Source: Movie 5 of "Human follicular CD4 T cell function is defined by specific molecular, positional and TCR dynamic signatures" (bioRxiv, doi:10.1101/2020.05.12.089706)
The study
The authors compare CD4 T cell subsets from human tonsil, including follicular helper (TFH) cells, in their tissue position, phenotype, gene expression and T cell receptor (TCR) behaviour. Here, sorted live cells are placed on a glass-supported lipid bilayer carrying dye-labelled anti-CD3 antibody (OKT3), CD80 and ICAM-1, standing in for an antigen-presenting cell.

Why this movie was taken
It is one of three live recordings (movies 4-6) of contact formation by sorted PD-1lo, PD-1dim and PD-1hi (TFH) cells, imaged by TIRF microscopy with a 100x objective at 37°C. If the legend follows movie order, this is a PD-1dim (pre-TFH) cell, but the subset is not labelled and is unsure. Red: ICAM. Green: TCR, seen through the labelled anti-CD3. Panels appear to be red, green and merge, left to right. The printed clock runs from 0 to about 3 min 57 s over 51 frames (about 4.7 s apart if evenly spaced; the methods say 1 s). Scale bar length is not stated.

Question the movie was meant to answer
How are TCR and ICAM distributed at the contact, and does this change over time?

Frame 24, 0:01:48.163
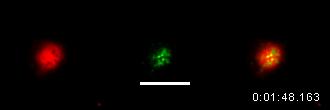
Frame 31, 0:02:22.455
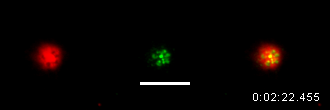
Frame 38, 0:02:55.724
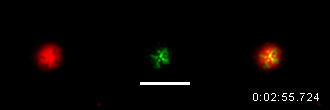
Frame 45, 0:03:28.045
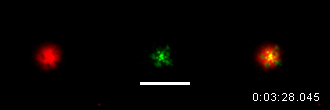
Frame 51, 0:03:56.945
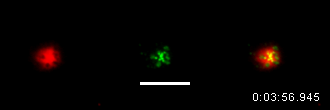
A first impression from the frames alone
Outer exclusion sites stay in place for about two minutes while the TCR inside them is remodelled. Seen: the lower ICAM-1 gap appears by about 1:34 and the left one by about 1:43-1:48. Each changes depth and outline but stays at nearly the same place to 3:56, moving by eye only about a twentieth to a tenth of the contact width. The left gap becomes shallow and then deepens again at the same site. Established: TCR microclusters in many T cells on bilayers are swept to the centre within minutes. Inference: these may be anchored sites (a cytoskeletal focus, a fixed membrane deformation or locally immobile ligand) where TCR contacts are repeatedly renewed. This goes beyond the notes, which favoured weak flow over anchoring.

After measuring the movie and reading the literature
One TCR-filled ICAM gap clearly stays put
In one human T cell on an artificial membrane, one of two named gaps in the adhesion-molecule layer clearly kept its place for about two and a half minutes while the T cell receptor signal inside it changed shape, but nothing here shows that the receptors were replaced or that the site was anchored.

The decisive tests are missing: no actin imaging, photobleaching or ligand-mobility measurement exists for this cell, so neither anchoring nor TCR renewal can be judged. Positions can be checked, in one cell.

Of the two gaps named, one is clearly persistent. The lower gap is found in 33 of 33 frames from 19 to 51, drifting about 2.5 px in a contact 24-29 px wide, while a bilayer speck does not move. Its 94% occupancy exceeds a rotation null of 52% at the 99th percentile, though that null ignores correlation between frames. The left gap was dated too early. It is a faint dimple at frames 23-25, nearly disappears, and is found in 18 of 19 frames from 33; its 58% occupancy barely passes. A lower-right gap is steadier, and an upper-right one fades.

TCR is enriched in the gaps relative to their surroundings. It rises outright at the left site, but at the lower site it falls modestly, once together with ICAM, so partial lift-off of the membrane cannot be dismissed. ICAM-1 occupied both positions before the gaps opened, which argues against a hole in the bilayer. TCR maxima near the sites last 4-16 frames and move inward, outward or not at all. Splitting and merging near the resolution limit would give this without exchange of molecules.

The explanation I favour, as inference, is ordinary TCR/ICAM-1 segregation with weak net inward transport. Late TCR tracks are slow (0.03 px/frame, n=7), and the tracker does see outer spots moving in at 0.29-0.52 px/frame in movie 4. Several measurements weaken it: 5 of 7 late tracks still go inward, early and late TCR correlations are similar, movie 4's late inner annulus is almost as static, and the early gap pattern shifted outward.

Neither other movie is a clean repeat. Movie 6 has static TCR, but its most persistent gap is TCR-free. Movie 4, which forms a cSMAC, has one persistent, mostly TCR-enriched low-ICAM site near the edge. So persistence is not specific to non-centralising cells. Subset names rest on legend order.

The paper already says that TFH clusters 'fail to move to the center', citing these movies, and Fig 5A shows TCR in ICAM gaps. Other relatives are the microsynapse and stalled clusters on immobile ICAM1 or without myosin. What is left is a small, single-cell detail: one exclusion gap that stayed in place.

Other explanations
1. Anchored site with TCR renewal (about 10%, inference). For: gap outlasts most TCR maxima and some maxima leave inward; the lower point also dipped in frames 1-11. Against: splitting or merging near the resolution limit ends tracks without turnover; one left-site maximum lasts 14 frames in place; lower gap drifts 10% of contact width; other gaps close.
2. Partial membrane lift or loss of TIRF contact (about 12%). For: lower TCR and ICAM drop together at frames 40-42; movie 6 has a TCR-free gap; rim recedes onto the lower-right gap. Against: TCR remains enriched relative to its ring in all three movie 5 gaps, and rises outright in the left one.
3. Bilayer defect or immobile ligand (about 5%). Against: ICAM reads 202-220 at the lower site in frames 16-18 and 205 at the left site at frame 22. Immobile anti-CD3 is not excluded, since no bare bilayer is shown.
4. Noise or unrelated gaps (about 3% for the lower site, about 25% for the early left site).

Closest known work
Nearest: 10.1101/2020.05.12.089706 (source, opened): same cells, reports TCR microclusters that fail to centralise. Left as new: only the frame-by-frame persistence of one clear ICAM-1 gap (and one weaker) in one cell.
PMC4923147 (opened): review of the microsynapse, TCR core in an LFA-1 ring, longer-lived with weak stimulation. Same: integrin around TCR. Differs: transient ring, no fixed sites with renewal.
PMC12993941 (opened): immobile ICAM1 disrupts centripetal actin flow and prevents TCR centralisation. Differs: ICAM-1 here is stated to be mobile.
PMC3421155 (opened): cites slowing or stasis of TCR microclusters on anti-CD3/ICAM-1 bilayers after blebbistatin or Myh9 loss. No gap tracking in passages read.
PMC4355629 (opened): WASP-dependent actin foci at TCR microclusters, high turnover, persisting during movement to the cSMAC; not fixed sites.
PMC12936205 (opened): about 40% of motile TCR clusters move outward in primary T cells.
PMC5638602 (opened): Th2 multifocal synapses; no site lifetimes in passages read.

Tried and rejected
Stage drift (speck fixed). Pre-existing bilayer hole (ICAM present before opening). Bleed-through (wrong sign). Random gap coincidence: rejected clearly for lower and lower-right, weakly for left, with a lenient null. Local 7x7 correlations are dominated by the rim-to-core gradient and not used. The re-centring tracker is biased to stay local, so independent detections and occupancy carry the claim. My first reading that TCR rises in both gaps as ICAM falls was too strong: at the lower site that is true only relative to the ring. Not run: a time-correlated null, and a significance test for early versus late speed. Searches 17-19, 24-27 and 36 found no fixed exclusion sites with TCR renewal, within open-access titles and abstracts.

